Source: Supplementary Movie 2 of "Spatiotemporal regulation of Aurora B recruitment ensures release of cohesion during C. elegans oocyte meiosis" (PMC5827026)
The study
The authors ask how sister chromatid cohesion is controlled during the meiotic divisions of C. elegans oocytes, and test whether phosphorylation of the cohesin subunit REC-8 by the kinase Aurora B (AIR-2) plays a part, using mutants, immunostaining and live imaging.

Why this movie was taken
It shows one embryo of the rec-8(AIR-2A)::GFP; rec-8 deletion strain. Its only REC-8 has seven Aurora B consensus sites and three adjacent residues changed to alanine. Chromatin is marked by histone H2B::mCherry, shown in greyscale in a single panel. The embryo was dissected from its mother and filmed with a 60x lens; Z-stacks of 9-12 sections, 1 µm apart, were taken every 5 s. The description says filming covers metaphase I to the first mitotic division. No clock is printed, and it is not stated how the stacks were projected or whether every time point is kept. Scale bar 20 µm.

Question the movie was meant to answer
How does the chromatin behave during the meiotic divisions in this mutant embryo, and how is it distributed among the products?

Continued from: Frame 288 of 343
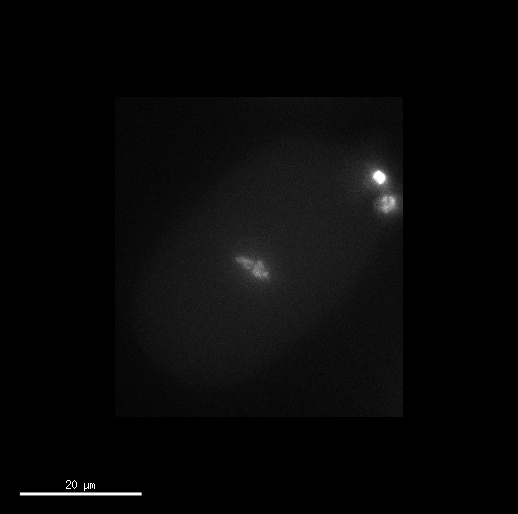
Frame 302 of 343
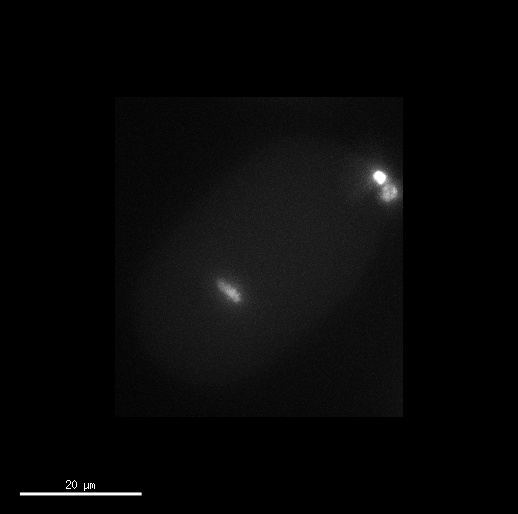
The first mitotic spindle completes chromosome alignment and then shifts toward the posterior, the sperm's original end. The loose, clumpy chromatin first flattens into a thin bar. The kink where the two arms meet, probably a trace of the separate parental groups, straightens only late.

The plate moves about 5 µm away from the polar bodies, slowly at first, with roughly 2 µm covered at the end. In wild-type embryos, cortical dynein anchored by GPR-1/2 and LIN-5 pulls harder on the posterior aster; the same probably happens here, though microtubules are unlabelled.

At the end the plate abruptly becomes thicker and shorter. Sister chromatids may be starting to part, but no gap is visible, and tilt or defocus could look similar. No chromosome is obviously left off the plate.

The two-lobed polar body slides nearly 2 µm toward the stationary bright one, as before, while the plate goes the opposite way, so simple embryo drift cannot explain the spindle's shift.

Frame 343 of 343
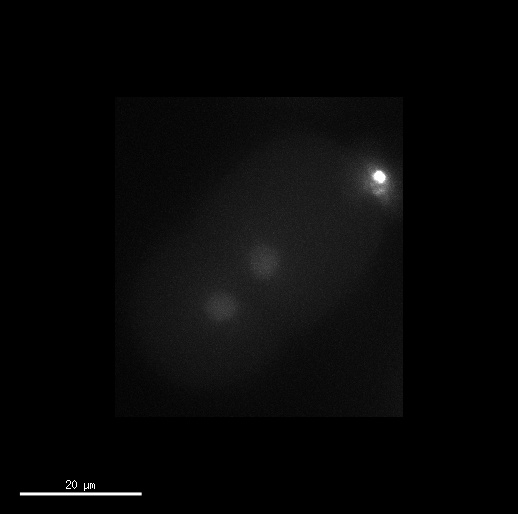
The embryo completes its first mitotic chromosome segregation, and the two sets re-form nuclei. The plate splits into two parallel bars that part along the long axis, supporting my hint that anaphase was starting. They separate quickly from about 4 to 8 µm, then more slowly to just over 10 µm. No lagging chromatin or bridge is visible. In wild-type embryos, cortical pulling and midzone microtubules drive this movement; neither is labelled here.

Each bar then swells into a smooth, dim sphere about 5 µm across, as expected from decondensation within new envelopes. The faint cytoplasmic outline seems to pinch between the nuclei late on, probably a cleavage furrow, though completed division is not shown.

The two-lobed polar body slides behind the bright one and partly re-emerges, so its fading is overlap or depth, not loss. Chromatin thus reached two polar bodies and one maternal pronucleus, whose genome joined a visibly clean mitosis. Mitotic cohesion relies mainly on SCC-1, however, so this success neither tests the AIR-2 sites nor proves that meiotic shares were equal.

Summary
Two rounds of maternal chromosome separation, and then one mitosis, turn the embryo's condensed oocyte and sperm chromatin into two daughter nuclei. Spindles, separase and REC-8 were unseen, so mechanism is inferred from H2B.

No clock is shown. At 5 s per frame the movie would last about 28.5 min, probably too short because time points seem omitted, so frame numbers are safer.

- Frames 1-13: the oocyte chromosomes sit clustered at the anterior cortex.
- Frames 13-76: two sets separate with a chromatin strand between them. They seem to merge at 49 only because the group tilts. One set compacts at the embryo's edge; the other loosens into about five or six bodies.
- Frames 76-146: the retained chromosomes regroup, one trailing a tail toward the first polar body until 118; the array then turns and nears the cortex.
- Frames 146-162: they split again, apparently unequally.
- Frames 162-209: the innermost set becomes a pronucleus while the sperm DNA decondenses.
- Frames 195-248: a pseudocleavage furrow narrows the embryo's middle, then relaxes.
- Frames 217-242: the pronuclei migrate and meet, probably by dynein.
- Frames 253-302: they centre, turn, condense and align on a shared plate, which shifts posteriorly.
- Frames 302-343: the plate separates cleanly, nuclei re-form and a furrow probably begins.

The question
The movie answers this partly. The chromatin separates twice (from about 28 and 153) and ends in three maternal products: two polar-body masses and one pronucleus, seen apart in 209 and 242. Compared with the paper's wild-type movie, two things differ.

Anaphase I is linked. A strand joins the sets at 36-48 and again at 61-76, and they hold at about 3 µm as seen in projection; wild-type sets at that spacing show no strand and go on past 6 µm.

Anaphase II looks unequal. At 156-160 the inner set has a little under half the H2B signal of the outer one, against about nine tenths in wild type, so the pronucleus probably received less chromatin than the second polar body. This is not settled: depth and glare affect it, and later the pronucleus matches the second polar body in total signal (209) and the maternal chromosomes are no dimmer than the sperm's (276-282), though imported histone and focus affect those comparisons.

The candidate AIR-2 sites are therefore not absolutely required for bulk separation in this embryo, but separation seems less clean. That fits cohesion being released incompletely, which nothing here reports directly. Anaphase I to anaphase II takes about 125 frames in both movies, so no delay is apparent if their frame intervals match. Chromosome counts and extrusion are unproven, and one embryo of each kind cannot show how regular the differences are.

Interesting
1. The first polar body stays compact, while the other mass becomes lobed and then clumpy (232-343). The second polar body also turns lobed in the wild-type movie, so the mutation need not be the cause; it may keep a nucleus that responds to the embryo's cell cycle. Confidence is low, since turning and defocus alter its appearance. Lamin or nucleoporin and membrane markers, with full-depth stacks, would test this.

2. Maternal and sperm chromosomes condense as separate groups and leave a kink in the plate until late (260-302). The parental genomes may keep distinct territories on one spindle. I am fairly sure of the separate groups, less sure that the kink marks their border. Labelling histone from only one parent and imaging tubulin would show it.

3. The compact sperm DNA makes excursions of about 15 µm during meiosis (13-76), yet stays in its own half. Streaming may move it; in other embryos katanin and kinesin-13 limit such travel and so keep it from the oocyte spindle (PMC11288632). Confidence is low to moderate here, because embryo rolling contributes. Tracking yolk granules and sperm DNA together, with and without kinesin-1, would separate these.

